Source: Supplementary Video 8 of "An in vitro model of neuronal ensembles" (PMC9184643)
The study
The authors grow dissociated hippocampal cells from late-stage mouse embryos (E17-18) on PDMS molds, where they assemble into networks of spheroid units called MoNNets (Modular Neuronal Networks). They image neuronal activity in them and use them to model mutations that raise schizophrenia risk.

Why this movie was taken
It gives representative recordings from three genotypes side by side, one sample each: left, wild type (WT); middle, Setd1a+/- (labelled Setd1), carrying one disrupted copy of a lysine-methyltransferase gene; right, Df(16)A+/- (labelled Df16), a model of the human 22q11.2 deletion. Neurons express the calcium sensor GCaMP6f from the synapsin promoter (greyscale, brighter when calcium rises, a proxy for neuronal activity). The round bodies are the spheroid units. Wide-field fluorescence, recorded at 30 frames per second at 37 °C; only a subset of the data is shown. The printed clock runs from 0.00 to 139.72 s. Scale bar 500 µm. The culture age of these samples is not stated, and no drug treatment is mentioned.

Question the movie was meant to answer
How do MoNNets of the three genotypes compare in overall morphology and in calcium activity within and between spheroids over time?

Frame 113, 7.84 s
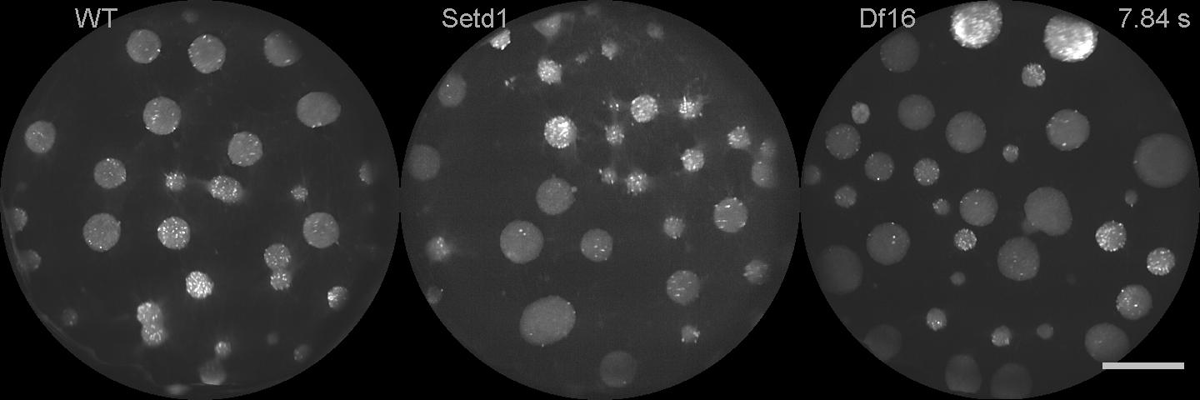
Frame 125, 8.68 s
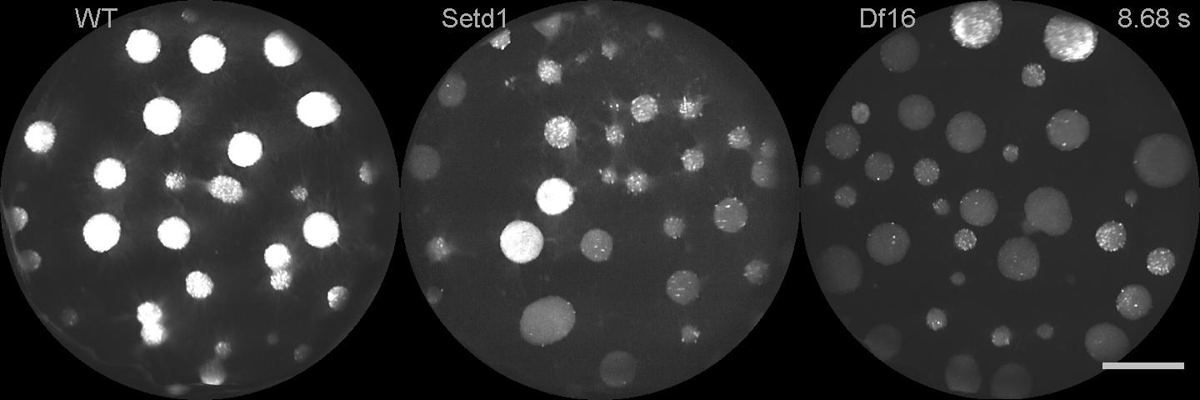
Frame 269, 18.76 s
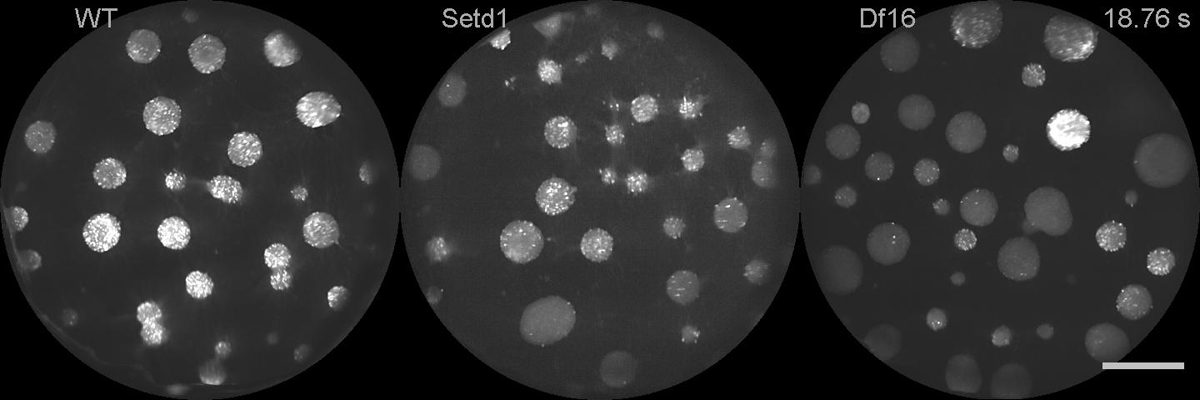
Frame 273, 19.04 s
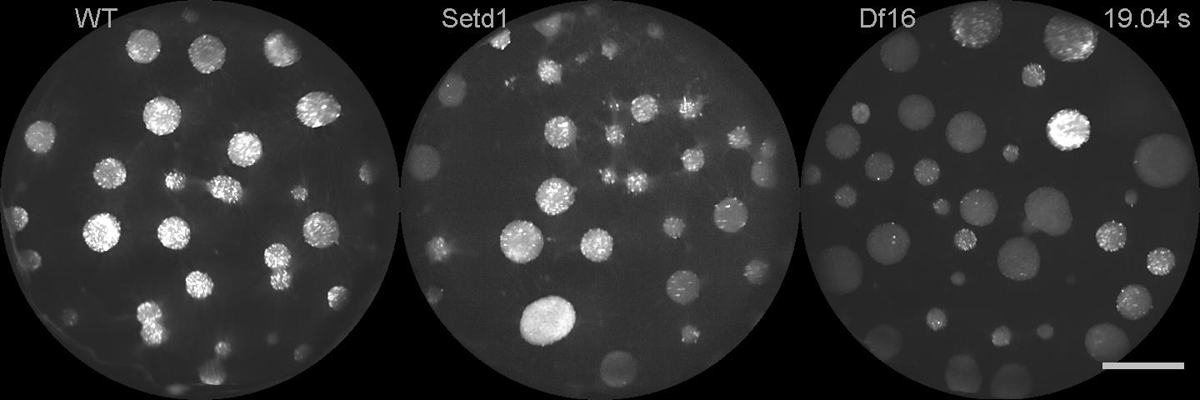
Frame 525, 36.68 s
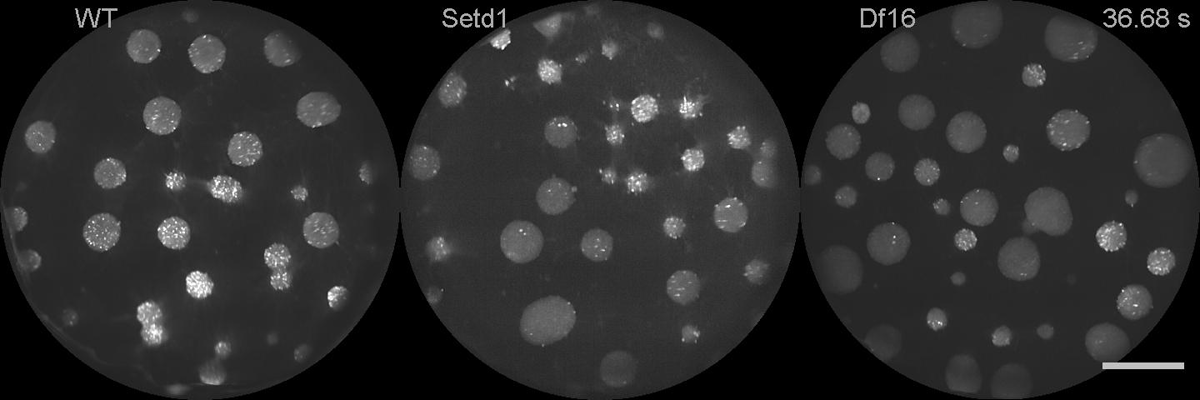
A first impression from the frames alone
WT spheroids form two loosely linked groups that can fire together or apart, with top and left-edge units taking part in every network burst. The frames show near-complete recruitment at 8.1-8.7 s and a central/lower-left re-firing at 19 s without the right-hand units. At 75.3 s the top and right-hand units fire while the central ones stay dim, and at 126 s the central and top units fire while three right-hand ones stay dim. Onsets within about 0.3 s over up to 2 mm imply spikes and synapses (established knowledge). Silent units sit between lit ones, so recruitment does not follow distance. Inference: modules with connector units, or recovery-dependent gating. Refractoriness alone does not explain it, because units that fired at 75 s differ in whether they join at 126 s.

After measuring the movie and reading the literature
Brain-cell clusters burst in two overlapping groups
In one wild-type culture, balls of neurons fired as two groups that burst together once and separately twice, while a few balls, mainly along the top and left edge, joined all three large bursts; the paper's Fig. 5b already maps the modules of this same sample.

No movie can test the cause here: nothing was stimulated, silenced or cut, and there are only three large bursts, one of them complete. What is seen is who joins which burst, in one culture.

That part is solid. Of 27 wild-type bodies measured, 12 central, lower and left ones skip the 75.3 s burst and join at 126.0 s, 5 right-hand ones do the reverse, 7 join all three bursts, and 3 are too dim to call. Steps dwarf the noise and no frames are duplicated.

Three details need correcting. In the 19 s re-firing only one of three top spheroids joins. Two of the seven universal joiners are not at the top or left edge. And recruitment does relate to space: spheroids sharing a pattern lie closer together (706 against 1131 um, p<0.0002), though distance alone does not predict joining.

The best reading is sparsely linked modules in which a burst may or may not ignite its neighbour. Recovery is a live rival. Against it, R1 and T3 had matched activity and rest before 126 s, yet only T3 fired; for it, several units that missed a burst had been bright longer. Three of 17 sitting-out spheroids show a faint response locked to the firing group; five have only a tiny step and nine nothing. Axons, a few active cells or residual scatter could explain it. Late fluctuations give mixed support: L1 follows the central group after 8 s but not later.

Non-random partial bursts recur in two of three other movies opened. In Video 2 phase III two groups fire apart and then together (0.557 against a shuffle maximum of 0.394), but only 3 of 24 regions join partial bursts of both groups, so connectors are poorly replicated. Video 1's connected culture shows several overlapping subsets (0.355 against 0.250). Isolated spheroids coincide no more than chance. Video 6 was uninformative.

Most of this is in the source paper. Fig. 5b 'WT Control' is this sample, with 16 of 16 positions aligned to about two movie pixels. It separates the central module from an outer one that includes top, left and right spheroids, and gives the small bodies a third module, which differs from the burst grouping. Supplementary figure images could not be opened. Partial bursts in clustered cultures are known from PMC4154651 and PMC4841573. What remains is the burst-by-burst switching around seven shared bodies and three faint non-igniting responses. The finding is real, largely plotted already, and of a known kind.

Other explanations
1. Recovery or activity-load gating, about 25% as main cause and possibly contributory. For: the large always-joining units had low bright loads (5-10 normalised s), C1-C5 had 10-19 before missing 75 s, and R2, R3, R3b stayed bright longer after 75 s. Against: R3 had the largest load (20.4) yet fired at 75 s; R1 and T3 had near-identical load (9.9, 9.4) and last-bright time (88.5, 87.9 s) yet only T3 fired at 126 s (one matched pair); L1 re-fired at 19 s with C yet joined at 75 s. Clipping truncates the loads.
2. Random recruitment, about 8%. For: 3 bursts only. Against: spatial clustering (p<0.0002), non-random participation in 2 other movies, and the Fig. 5b modules.
3. Imaging artefact (gain, stray light, splice), <2% for the main pattern: no duplicate frames, and R3/R3b stay flat while neighbours flash. For the faint responses scatter is not fully excluded: the three responders are the closest or among the closest large spheroids to active ones (447-526 um), and C2's surroundings also follow T2/T3 (0.48, 0.47). Against: C3, c7, c8, l2 at 500-548 um show little or nothing.
4. Faint responses as GCaMP in incoming axons or a few firing cells: not separable here.

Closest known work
PMC9184643 (source, opened): same sample, modules plotted; no burst-by-burst account or shared top/left set.
PMC4841573 (opened, passages): nearest for mechanism. Connected clusters of rat cortical neurons show conditional propagation, bursts confined or spreading depending on sender strength. Differs: electrodes, regular patterning, cortical cells.
PMC4154651 (opened, passages): nearest for the phenomenon. Calcium imaging of self-organised cortical clusters; most bursts involve a subset and functional communities reflect frequent sequences. Differs: longer recordings, directed networks.
PMC10534818 (opened, passages): 3D neuron clusters with network and sub-network bursts.
PMC6554329, PMC6783273, PMC9768383 (search abstracts only): mesoscale structure and partial activation.
Left as new: the burst-by-burst switching around 7 shared bodies, and the faint driven response in 3 of 17 non-igniting spheroids.

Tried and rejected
Automatic watershed segmentation broke up spheroids; hand-placed circles used. Quiet-interval and load accounts tested, insufficient alone but not excluded. A first noise window for R1/R2 overlapped their own 75 s decay; redone on quiet frames. Stray light tested by annulus subtraction and equally near non-responders, not fully excluded. Earlier draft miscounted the isolated-spheroid clusters; recounted in a check. Leader and speed estimates dropped (0.28 s sampling, clipping). Video 2 phase I detections merge into long overlapping events and were not used.

